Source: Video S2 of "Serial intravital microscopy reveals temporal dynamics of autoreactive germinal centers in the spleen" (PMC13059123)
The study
The authors implant a glass abdominal imaging window over the spleen of mice and use two-photon microscopy to image the living, anaesthetised animal repeatedly over days to weeks.

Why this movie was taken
It is part of the tests of time-lapse imaging of cell movement through the window. CFSE-labelled B cells were transferred into CD8a-cre;tdTomato mice, whose CD8 T cells are fluorescent. Three side-by-side panels show one splenic follicle 1, 2 and 9 days after transfer. The colours are not defined in the text available; most likely green is CFSE (B cells), magenta is tdTomato (CD8 T cells) and cyan is second-harmonic signal from collagen; whitish objects are not identified. Thin lines are cell tracks, coloured by time (blue early, red late). Views are 3D reconstructions, processed with drift correction; magnification changes between the first and last frames. The printed clock runs from 0:00:00 to 0:39:36. Scale bar 20 µm. Whether these mice received any other treatment is not stated.

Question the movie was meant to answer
Can labelled cells be followed in the same follicle in separate imaging sessions, and how do they move in each?

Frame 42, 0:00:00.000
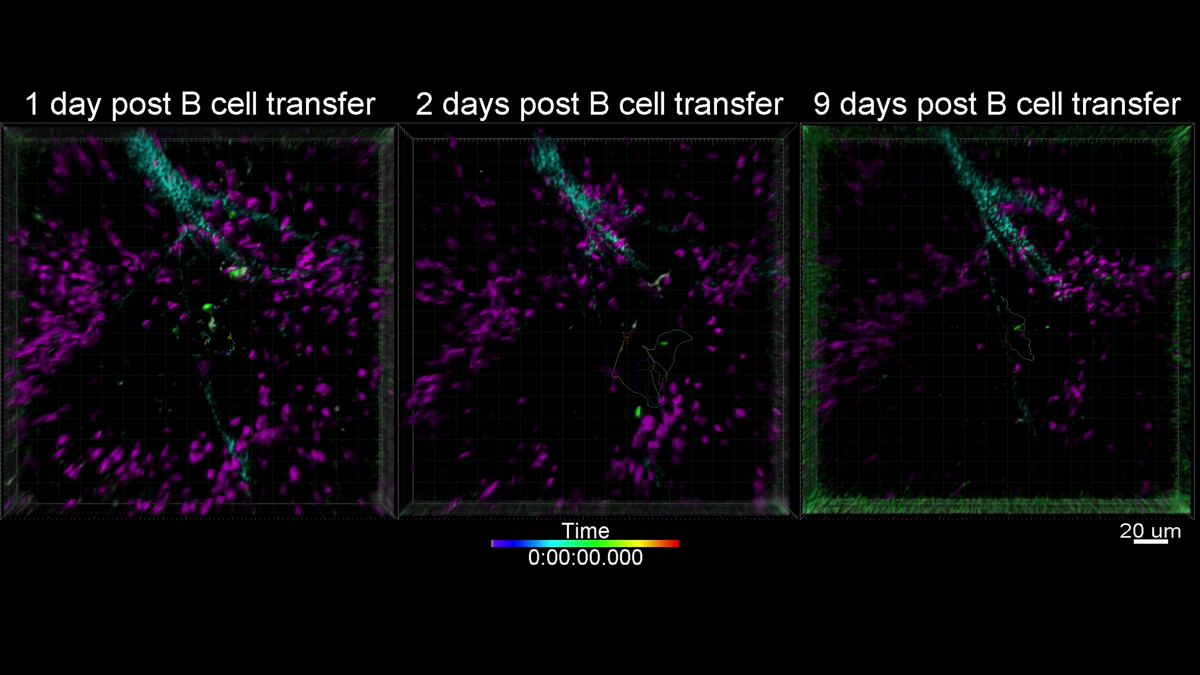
The spleen's white pulp sorts lymphocytes into zones: B cells crawl through follicles, guided mainly by CXCL13 acting on CXCR5, while T cells gather around arterioles under CCR7 ligands. Transferred B cells enter from the blood and join this traffic, typically crawling several micrometres per minute as they scan for antigen. The experiment asks whether labelled cells can be followed in one follicle across sessions, and how they move in each.

The same forked collagen structure, probably a trabecula or vessel sheath, recurs on all three days, so the site has been found again. CD8 T cells (probable tdTomato signal) crowd along it and around a sparsely populated region, which is probably the follicle, filled with unlabelled host B cells. Only a few CFSE-bright cells, presumably donor B cells, lie inside: a small cluster on day 1, two clear cells on day 2 and about one on day 9. Division diluting CFSE, departure or death could each explain so few. CD8 T cells also look sparser on day 9, though poorer imaging depth could contribute.

Movement cannot be judged from one time point, but the tracks, already drawn for the whole session, foretell wide, looping paths on day 2. The branched pale object beside the collagen may be an autofluorescent macrophage or stromal cell.

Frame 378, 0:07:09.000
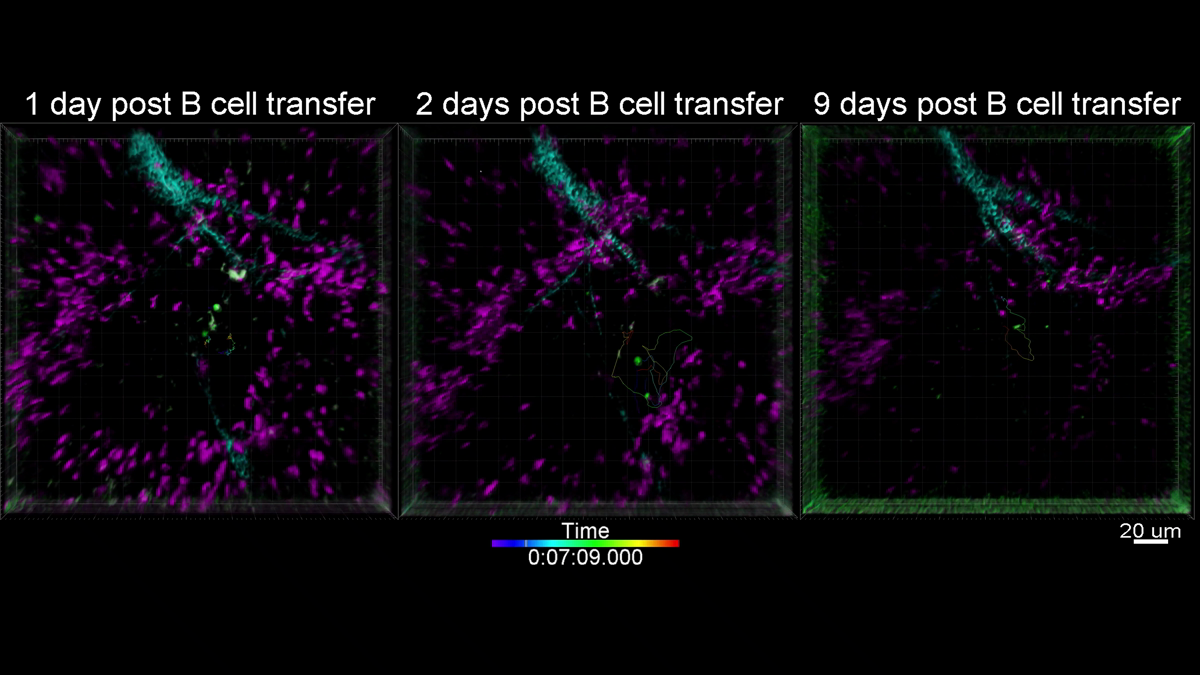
On day 2, a probable donor B cell crawls from the follicle edge, beside a clump of CD8 T cells, into the sparse interior. It ends about 30 µm away after seven minutes, roughly 4 µm/min net by the printed bar. That bar makes lymphocytes only about 5 µm across, smaller than expected, so true distances and speeds are probably about half as large again. The cell runs for some four and a half minutes, then slows and looks rounder. This run-then-pause pattern fits active amoeboid migration, probably guided by stromal contacts and CXCL13.

A second CFSE-bright cell fades within the first two minutes, and a small one later appears nearer the T cells; several minutes without clear signal separate them, so they cannot be linked securely. On day 1 the clustered cells shift only slightly, and on day 9 the cell has almost no net displacement.

CD8 T cells still largely spare the follicle. Their apparent crowding along the day 2 collagen coincides with new collagen branches, suggesting a shift in imaged depth rather than influx. The branched pale object stays put, favouring a resident macrophage or stromal cell.

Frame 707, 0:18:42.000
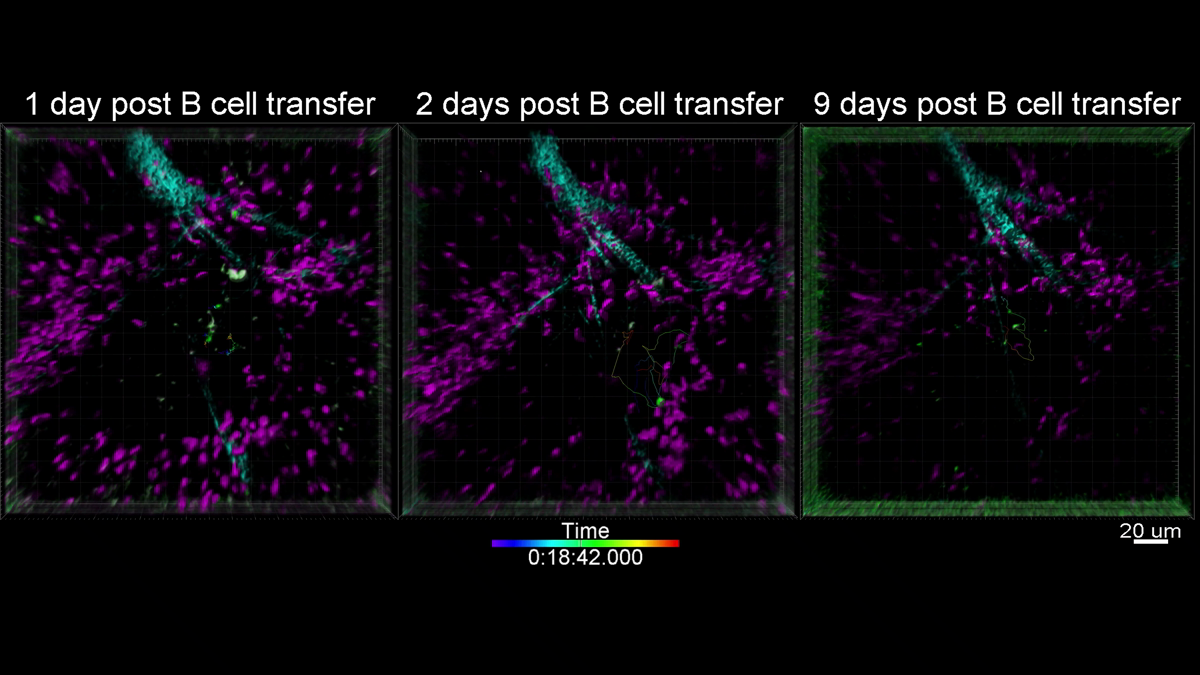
On day 2, the follicle's probable donor B cells keep searching without a steady direction, and one returns to the border with the CD8 T cells. From 7 to about 13 minutes, the brighter cell wanders within roughly 10–12 µm by the printed bar and changes from round to angular. It then covers about 10 µm in two minutes and slows to about 2 µm/min beside the T cells; its steps are short and continuous throughout, so it is the same cell. Slowing might reflect local contacts or chemokine cues, but no specific interaction is resolved. The second CFSE-bright cell moves along the border until about 13 minutes, then dims against the T cells, probably by changing depth.

On day 9, a second CFSE signal appears beside the collagen from about 13 minutes and creeps toward the first, while the first changes shape but stays confined. Two cells are therefore probably present, one mobile and one stationary.

On day 1, the clustered CFSE signal rearranges locally and looks more fragmented, so individual cells are hard to follow. CD8 T cells still mostly spare the follicle; their denser day 2 band again appears together with clearer collagen, favouring a depth shift.

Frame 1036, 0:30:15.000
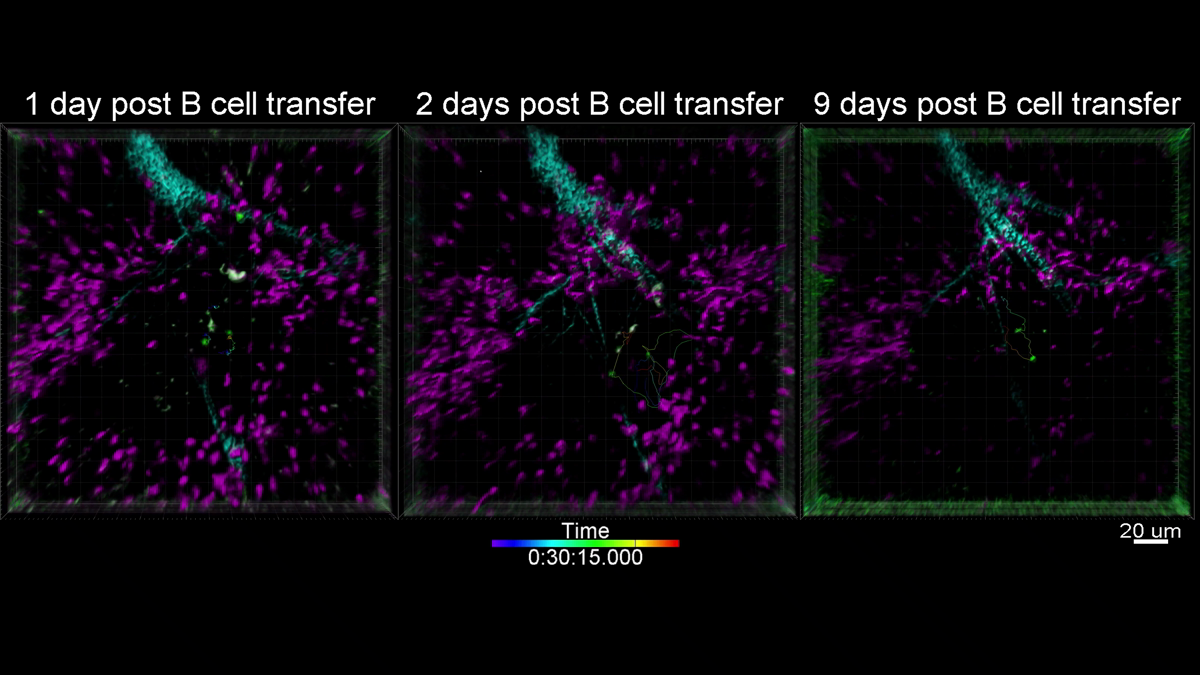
On day 2, two probable donor B cells now patrol the follicle at typical amoeboid speeds, along separate routes. The brighter one leaves the border with the CD8 T cells and crosses the sparse interior, ending about 33 µm away by the printed bar after 11.5 minutes. It moves at roughly 4–5 µm/min until 24 minutes, then more unevenly, and by 30 minutes it has nearly stopped and faded, perhaps by changing depth. The second CFSE-bright cell moves along the border, then from about 21 minutes heads inward at about 3–4 µm/min. It slows, and after 29 minutes turns back. From about 26 minutes a third, dimmer CFSE signal moves up beside a small pale object in the follicle while the first two cells are still visible, so at least three donor cells are probably present.

On day 9, the mobile B cell runs from the collagen side to the stationary cell, overlaps it near 22 minutes and moves on past it, while the stationary cell stays put. The encounter therefore looks like a passing contact at most.

On day 1, the CFSE cluster still only rearranges locally. CD8 T cells mostly spare the follicle, though a few appear inside its day 2 edge from about 20 minutes.

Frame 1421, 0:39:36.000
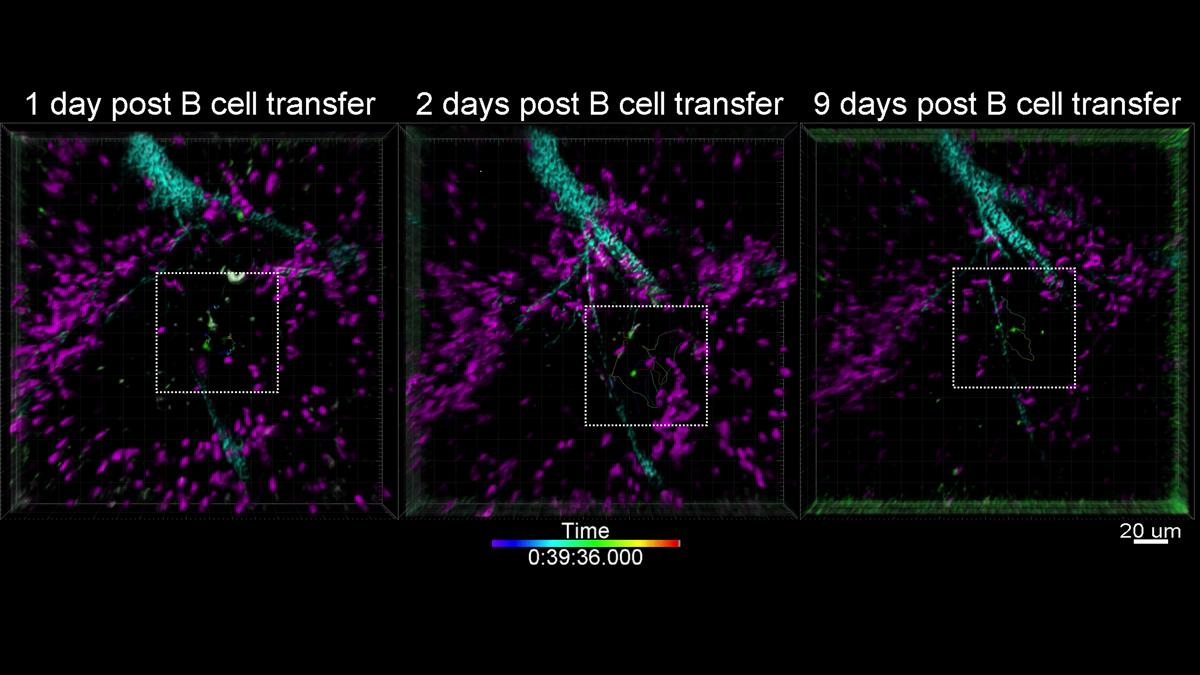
On day 2, one probable donor B cell drops out of view while another keeps searching. The first fades at its pause on the far side just after 30 minutes. CFSE signal then brightens and creeps between two small pale objects in the follicle, lower than the branched one on the collagen, and stays there to the end. Because a dim CFSE signal was already there while the first cell was still visible, this is probably a different B cell. It may be contacting a macrophage or stromal cell, but overlap in projection does not prove contact. The second cell moves at about 6–7 µm/min by the printed bar until 32 minutes, turns back near the T-cell border, almost vanishes near 36–37 minutes and reappears in the sparse interior by 39. Its dimming and return fit movement in depth.

On day 9, the mobile B cell turns back, rejoins its stationary neighbour near 37 minutes and ends beside the collagen; the neighbour never leaves its site. The day 1 cluster barely shifts.

CD8 T cells at the day 2 border string out, and several appear inside the follicle after 35 minutes, but collagen sharpens too, so a change of imaged depth may contribute.

With so few cells, differences between days remain descriptive.

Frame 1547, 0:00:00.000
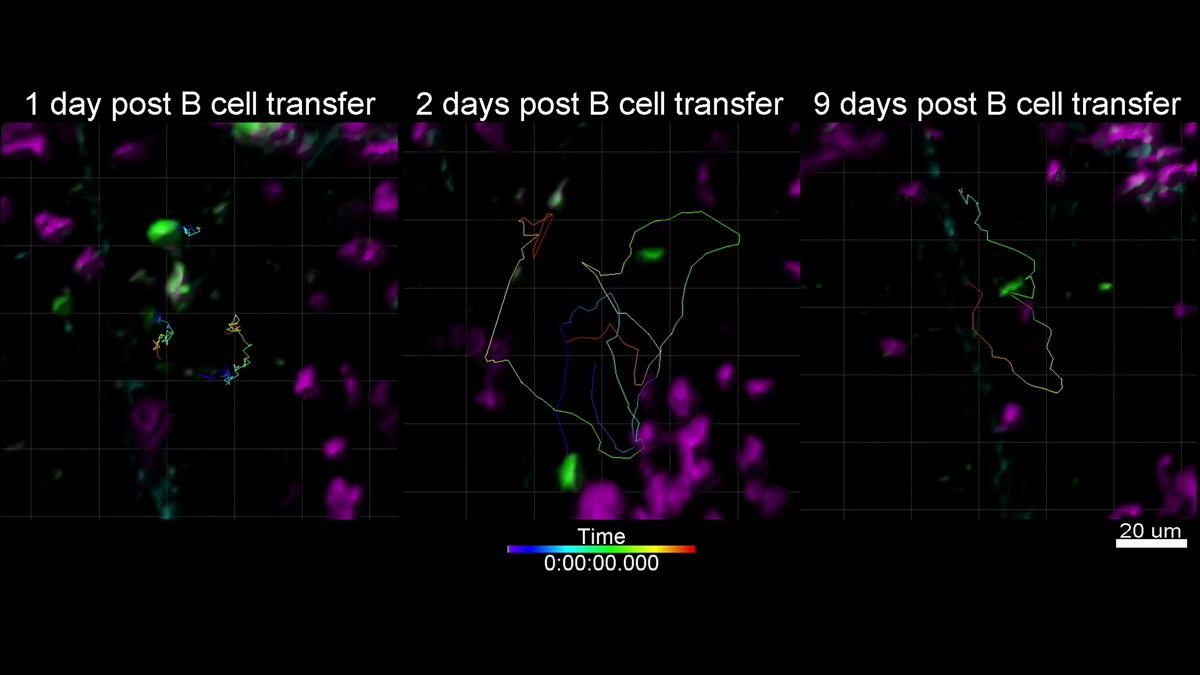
The follicle has not changed state: the first time point is replayed closer up, so the vanished and relocated cells are not biological events. What it adds is a comparison of search behaviour. Day 1 tracks stay within roughly 20 µm, consistent with local wandering or restraint by contacts. Day 2 tracks loop across about 70 µm, fitting wide amoeboid scanning. This closer view's bar gives CFSE-bright cells a lymphocyte-like 7–8 µm width; the overview's bar gives only about 5 µm, so overview distances and speeds were probably a third too low.

One day 2 track starts at the CFSE-bright cell beside the CD8 T cells; the other starts deeper in the follicle, well away from the second bright cell. One track also contains a long straight segment toward the small pale objects, as software would draw across a gap, so it may join two different cells.

On day 9 the only long track starts beside the collagen, passes the stationary cell's site, then loops back toward the collagen, as expected for a separate mobile cell. With so few tracks, day-to-day differences could simply reflect different cells.

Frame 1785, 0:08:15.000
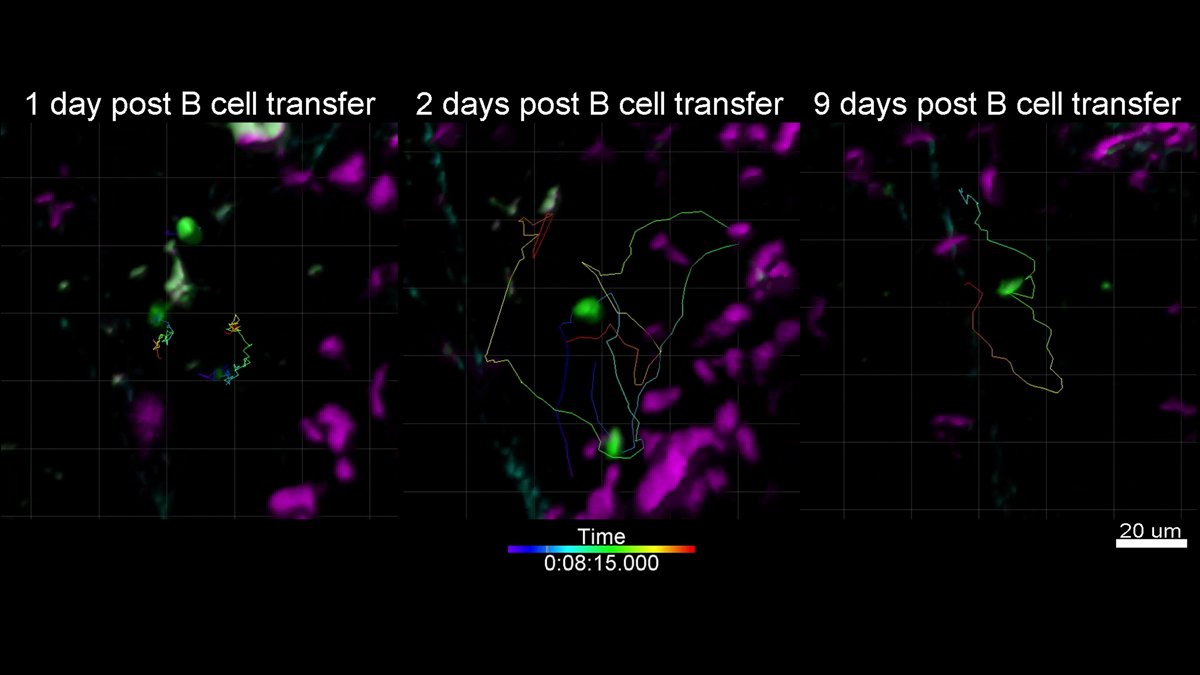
On day 2, one probable donor B cell runs from the T-cell border into the follicle, then shifts to slower searching. It covers about 38 µm in the first 4.4 minutes (8–9 µm/min), then slows mostly to 2–5 µm/min, rounding up before turning toward the interior. This looks like the run-and-pause rhythm of amoeboid migration; fresh stromal contacts or chemokine cues could prompt the pause. The run is faster than the roughly 5 µm/min average reported for B cells in mouse splenic white pulp (PMC13721799), as a burst within a slower average would be.

A second CFSE-bright cell comes into view inside the follicle at about 6 minutes and reaches the CD8 T cells by 8. The cell that faded at the start was last faintly seen about 35–40 µm away near 2 minutes. A B cell could cover that distance in the gap, but nothing visible links the two.

On day 1, the round B cell creeps only about 7 µm beside the pale branched object, suggesting restraint or low motility. On day 9, CD8 T cells pass the stationary CFSE-bright cell in the first five minutes without a lasting association. The day 2 T-cell band rearranges, but depth shifts could contribute.

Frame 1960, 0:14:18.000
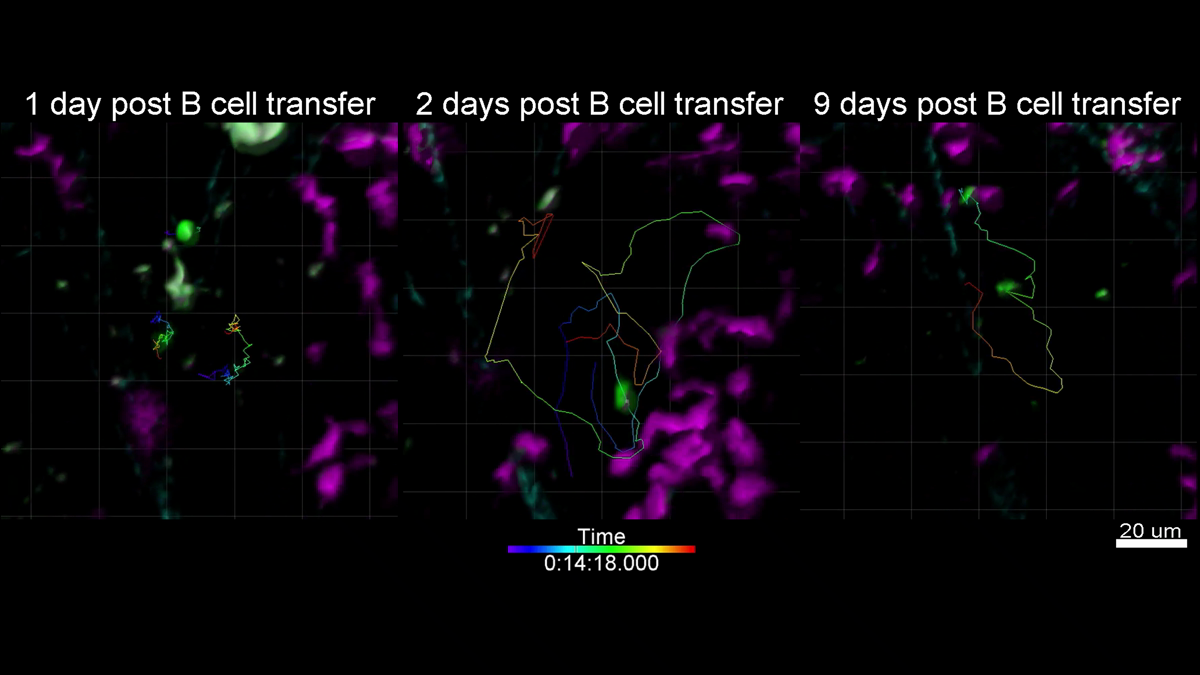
On day 2, both probable donor B cells switch from slow local searching to fast runs. The first reaches the far end of its loop in the follicle interior by about 10 minutes, then turns back toward the CD8 T cells. It quickens, slows near 12–13 minutes, then covers about 12 µm in the last minute. Its steps are short and continuous, so it is securely one cell. Turning back could reflect chemokine sensing or simply random scanning.

The second lingers at the T-cell border until about 10 minutes, then runs along the T cells' edge, some 23 µm by 13 minutes (about 7 µm/min). It thins and dims, brightens briefly at 12.6–13.2 minutes, then dims again without vanishing: a faint CFSE trace remains against the border T cells at 14 minutes. It has probably slipped to another depth among or beneath them, though B–T contact is not resolved.

On day 9, a new CFSE signal appears beside the collagen and CD8 T cells from about 12 minutes while the stationary signal persists, supporting two separate cells. On day 1, the upper round cell stays put, while its lower neighbour brightens strongly between 11 and 13 minutes and shifts a few micrometres.

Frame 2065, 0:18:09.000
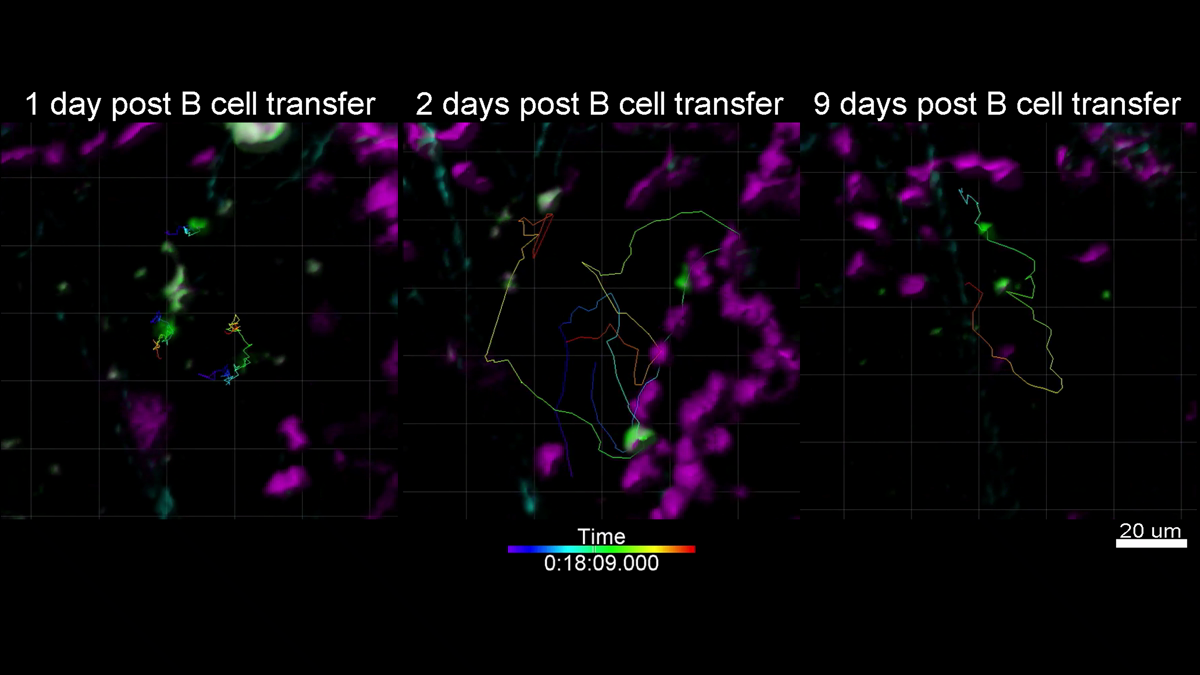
On day 2 the first probable donor B cell completes its loop and returns to the follicle border. It barely advances until about 16 minutes, then stretches out and covers some 9–10 µm by 17.6 minutes (roughly 5–6 µm/min), before rounding up against the CD8 T cells. This stop fits a pause at local contacts, but overlap in projection does not prove B–T contact.

The second B cell stays faintly detectable against the border T cells until about 16.5 minutes, is lost for barely a minute, and re-emerges by 17.6 minutes a little farther along the same edge, about 12 µm on by 18. The short gap and matching path make it very probably the same cell, travelling out of the best-imaged depth alongside the T cells.

The day 2 CD8 T cells loosen from a dense clump into a chain along the border, probably through their own crawling plus some depth change.

On day 9, the B cell beside the collagen leaves the nearby CD8 T cells and moves about 10 µm, mostly between 15.4 and 16.5 minutes, while the stationary cell stays visible. This strengthens the two-cell reading.

The day 1 round cell elongates and creeps only 3–4 µm, still locally restrained.

